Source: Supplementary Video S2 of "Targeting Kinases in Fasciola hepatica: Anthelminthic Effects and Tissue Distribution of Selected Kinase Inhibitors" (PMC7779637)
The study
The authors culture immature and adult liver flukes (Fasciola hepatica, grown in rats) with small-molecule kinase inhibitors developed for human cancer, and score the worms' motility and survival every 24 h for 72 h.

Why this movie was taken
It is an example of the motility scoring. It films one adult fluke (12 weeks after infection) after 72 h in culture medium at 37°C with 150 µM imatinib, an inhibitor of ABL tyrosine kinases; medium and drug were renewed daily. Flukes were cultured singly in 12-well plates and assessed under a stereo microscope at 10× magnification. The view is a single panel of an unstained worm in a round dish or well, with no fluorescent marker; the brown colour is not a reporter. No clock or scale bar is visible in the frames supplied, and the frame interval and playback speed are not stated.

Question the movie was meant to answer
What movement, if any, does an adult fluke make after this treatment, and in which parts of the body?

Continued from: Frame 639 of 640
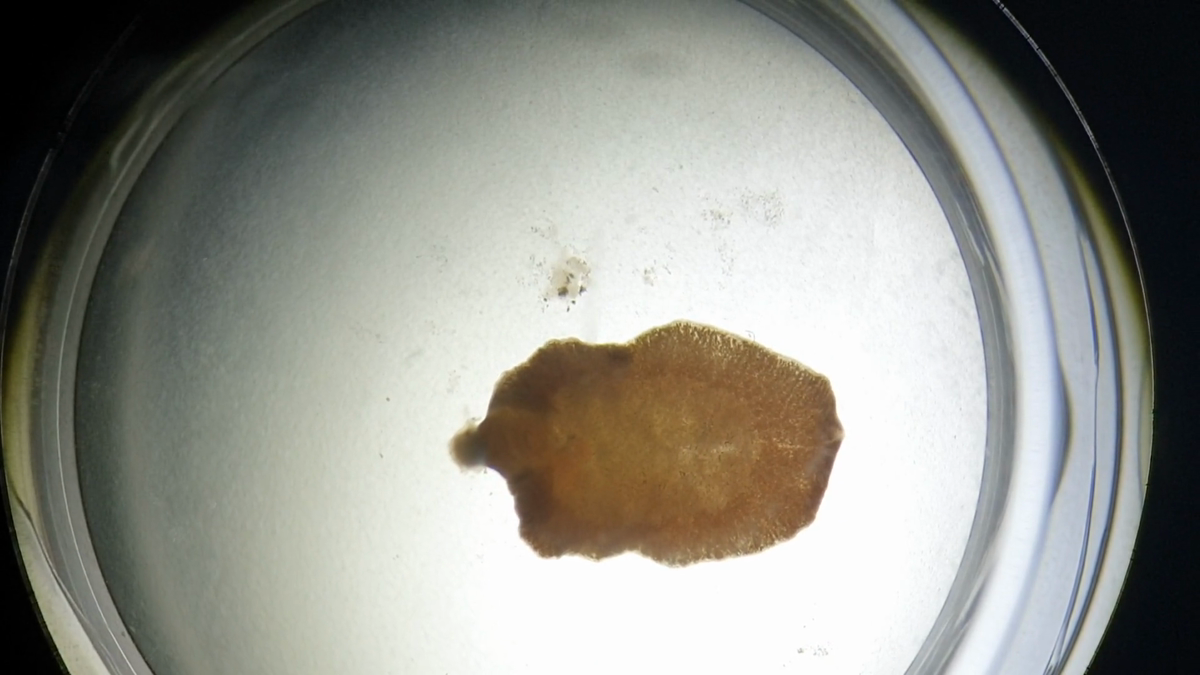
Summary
The fluke has no skeleton: layers of body-wall muscle, coordinated by ganglia and nerve cords, deform a fluid-rich parenchyma of nearly constant volume. Over 640 frames this worm stayed alive and changed shape slowly. It was nearly still until about frame 55, then unfolded its hind margin and drew in its head cone, reaching a blunt front and extended rear just after frame 113. It almost stopped from about frame 120 to 193, then shortened its front again, unevenly between the shoulders, by frame 273. By frame 353 it was about 9% shorter than at the start. From there to frame 513 it pushed its head knob forward on a short neck as one flank narrowed, and it regained its starting length. From about frame 530 to 595 both ends shifted forward together, and then both shifted rearward again.

Longitudinal muscle probably shortened each end while circular or diagonal muscle, or relaxation elsewhere, let fluid move. Elastic recoil may have contributed, but repeated reversals make purely passive movement unlikely.

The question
The fluke moves, slowly and intermittently, mainly at its two ends. The head and shoulders retract and extend (frames 55–120, 193–273, 353–639), and the hind end unfolds, draws in and extends again (frames 55–120, 530–639). One flank bulges and later narrows (frames 273–573). The soft axial tissue of the trunk slides backward and forward with the ends, while the flank margins move much less. I saw no travelling trunk wave, clear sucker grip or crawling.

The authors scored this worm 1, minimal activity, and their DMSO control as normal. The films agree: the control stretches its head cone, narrows, folds and swings its whole trunk, and its outline changes roughly ten times as much per frame. The movie therefore answers whether and where this worm moves, and with the control it shows low vigour. True speed is unknown because playback speed is not stated, and one worm per treatment, without an earlier recording, cannot prove what imatinib caused.

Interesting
First, both ends finish about 13% of a body length further rearward relative to the debris, and the mid-trunk axial tissue about 5%, although much of the flank margin moves only a few percent and body length is the same at frame 639 as at the start. The flanks may be held, by ventral sucker, spines or friction, while tissue shifts within them. The displacement is fairly certain, the anchoring a guess; filming from below and tracking surface marks would test it.

Second, the two shoulders move unequally, most clearly in frames 193–273, when one retracts as the other creeps forward, and in frames 513–573, when one advances about twice as far as the other. This could mean one-sided nerve or muscle control, local damage, or one side sticking to the dish. I am confident of the asymmetry, not its cause. Turning the worm over, comparing controls and staining muscle and nerves could separate these.

Third, pale, ragged material surrounds the head knob in frame 1, lies beside it in frame 113 and persists as a thin fringe at the end. It could be shed tegument, regurgitated gut contents or a flared sucker; my confidence is low. Higher magnification, scanning electron microscopy and sections of treated and DMSO worms would identify it.

